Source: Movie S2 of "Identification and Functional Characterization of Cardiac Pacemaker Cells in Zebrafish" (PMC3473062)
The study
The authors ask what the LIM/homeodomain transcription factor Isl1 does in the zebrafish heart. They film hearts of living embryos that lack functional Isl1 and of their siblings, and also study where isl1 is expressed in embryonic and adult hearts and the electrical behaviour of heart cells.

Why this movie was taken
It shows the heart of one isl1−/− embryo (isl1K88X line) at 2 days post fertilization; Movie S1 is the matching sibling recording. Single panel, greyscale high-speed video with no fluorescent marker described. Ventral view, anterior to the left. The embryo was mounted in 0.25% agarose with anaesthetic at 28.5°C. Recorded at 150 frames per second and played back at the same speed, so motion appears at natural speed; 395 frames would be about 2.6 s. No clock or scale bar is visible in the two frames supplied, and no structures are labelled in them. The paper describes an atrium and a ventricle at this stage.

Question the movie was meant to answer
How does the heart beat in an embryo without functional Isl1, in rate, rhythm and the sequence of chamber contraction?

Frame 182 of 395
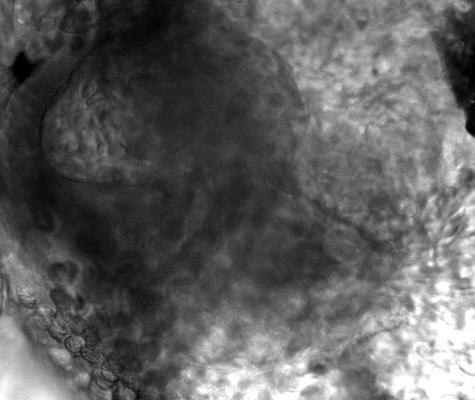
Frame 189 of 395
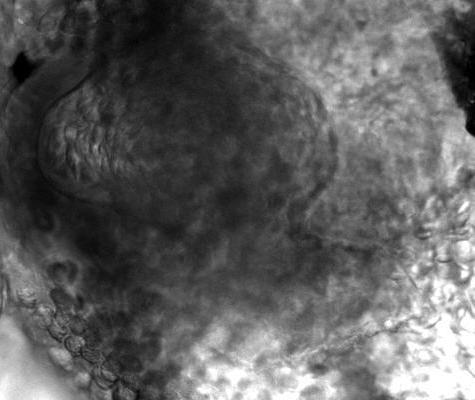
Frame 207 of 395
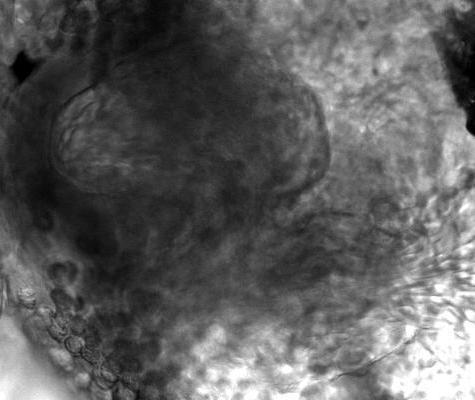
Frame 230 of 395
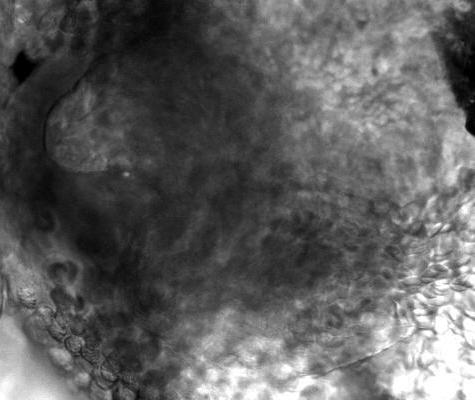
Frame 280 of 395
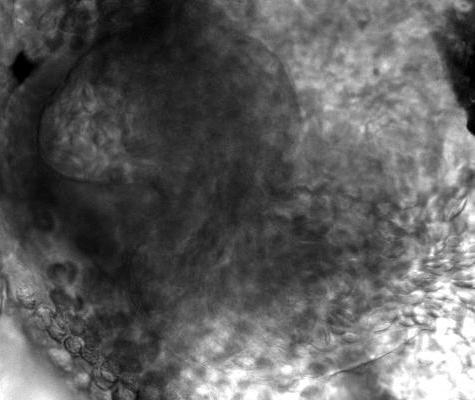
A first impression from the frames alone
One diastole is lengthened to about 1.3 cycles, and the pace recovers at once. Atrial onsets near frames 92, 178, 285 and 367 give intervals of about 86, 107 and 82 frames. Both chambers stay relaxed past frames 260-264, when the fourth beat was due, and slow venous filling continues. The wait is well short of two cycles, so one dropped impulse from an unchanged clock fits poorly. The late beat still starts at the venous end with the same wall pattern (frames 291-293 resemble 99-102 and 374), which argues against an ectopic escape focus. Slower pacemaker depolarisation or variable exit into the atrium without Isl1 are inferred causes. Isl1 is known to matter for pacemaker cells, so a slow heart with pauses is not itself new. What deserves a second look is the partial, non-multiple length of the pause and its instant recovery.

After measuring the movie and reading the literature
One late heartbeat, already marked in the paper
In a zebrafish embryo lacking Isl1, one heartbeat interval of four is about 30% longer than the others and the next is back to normal, but the source paper already marks this same long beat in its Figure 1B and plots the irregular rhythm in three mutants.

What this movie cannot test comes first: it records motion, not voltage, and holds four full intervals from one mutant. Whether the pacemaker fired late, or its impulse left late, is untested.

The late beat itself is real. The four intervals are 549, 575, 718 and 543 ms. One of four is long, 1.29 times the mean of the rest. Tracking a single atrial wall line gives almost the same spacing. Frames are not repeated and the background is steady.

During the wait the atrial wall holds within one pixel from frame 255 to 284, while the same line jumps at five of five beats. Of 67 quiet tiles, two cross threshold, and they are not adjacent; a planted one-pixel shift is caught in 40, but a quarter-pixel shift in only one. A broad twitch is therefore excluded, a faint or local one is not. Inflow slows and blood cells drift in the ventricle. The kymograph suggests the ventricle keeps filling, but my numerical ventricular tracks missed visible contractions and are withdrawn.

In four of four beats tested, including the late one, motion begins at the inflow, crosses the atrium and reaches the ventricle last. This argues against a distant ectopic start but cannot resolve a small shift within the inflow ring.

The sibling gives seven intervals of 310-322 ms, none long, by the same stated method.

The best reading is a defective venous pacemaker that fired late once. A dropped impulse from a steady clock would need about 167 frames, not 107.7. Wenckebach-type exit block should show shortening intervals beforehand and a longer one afterwards; the reverse is seen, in very few beats. A one-beat exit delay should shorten the next interval, and it did not.

None of this is new in substance. Figure 1B of the source paper is this movie's kymograph, and a double arrow marks this interval: its three cycles stand at about 1 : 1.05 : 1.31, as in my measurements. The text reports slow, irregular cycles, inflow initiation and probable pacemaker failure, with stops of 10-20 s later. Figure 1C shows 20 beats in each of three mutants, the longest only about 1.2 times the median. Knockdown embryos with sinus bradycardia and frequent pauses were described separately.

What is left is a number for the long cycle, the regional order of motion, and an untested question: do long intervals form one continuous tail? That needs many more beats and electrical imaging.

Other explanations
1. Wenckebach-type exit block, about 13%. For: the pause is not a multiple. Against: intervals should shorten before the pause, and the post-pause interval should exceed the one preceding the pause; here 82.4 then 86.3 before, 81.5 after. Only 4 intervals, so not excluded. 
2. One-beat exit delay or a shift of site within the inflow ring, about 13%. Against: a pure delay from a steady clock should shorten the next interval to about 59 frames; seen 81.5. A small site shift is below the 25 px tile resolution. 
3. Dropped impulse from an unchanged clock, about 1%: needs about 167 frames; seen 107.7. 
4. Anaesthetic or mounting alone, about 2%: the sibling is regular in the stated same medium. An interaction with genotype is untested. 
5. File artefact, below 1%.

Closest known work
Nearest: PMC3473062 (opened), the source paper itself: same embryo, same long interval marked. What is left as new is only the explicit figure of 1.29 cycles, the regional start order and the bound on a hidden twitch. 
PMC3597335 (passages opened): isl1 morphants with severe sinus bradycardia, frequent pauses, 59 bpm at 72 hpf; cites intermittent sinus exit block in shox2 morphants. Later stage, knockdown, no beat-by-beat lengths in what I read. 
PMC7367351 (passages opened): 381 CRISPR-targeted 2 dpf embryos, 10.3% with sinoatrial pauses (over 3 median intervals), 9.5% with arrests; hcn4 mutation raises risk. Much longer pauses than 1.3 cycles. 
PMC12905712 (passages opened): human Wenckebach exit-block criteria. 
PMC13174630 (passages opened): irregular, noisy firing near sinus arrest in rabbit and mouse node; no Isl1 in what I read. 
PMC4335124 (passages opened): zebrafish sinus bradycardia, different gene. 
PMC7914448 (passages opened): review of zebrafish sinoatrial development; cites hcn4 knockdown with sinus pauses.

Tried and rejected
Aborted contraction in frames 255-279: 2 of 67 quiet tiles crossed threshold, scattered; planted 1 px shift found in 40 of 67, but 0.25 px in only 1 of 67, so faint twitches are not excluded. Moving blood masks the bright inflow. 
Rising ventricular motion after frame 262: appears to be drifting blood cells. 
Numerical ventricular wall tracking: failed its positive control, withdrawn, including the earlier 20 to 17 px value. 
Stronger post-pause beat: wall brightness dip was larger, edge excursion was not, but that edge track is unreliable. No claim.

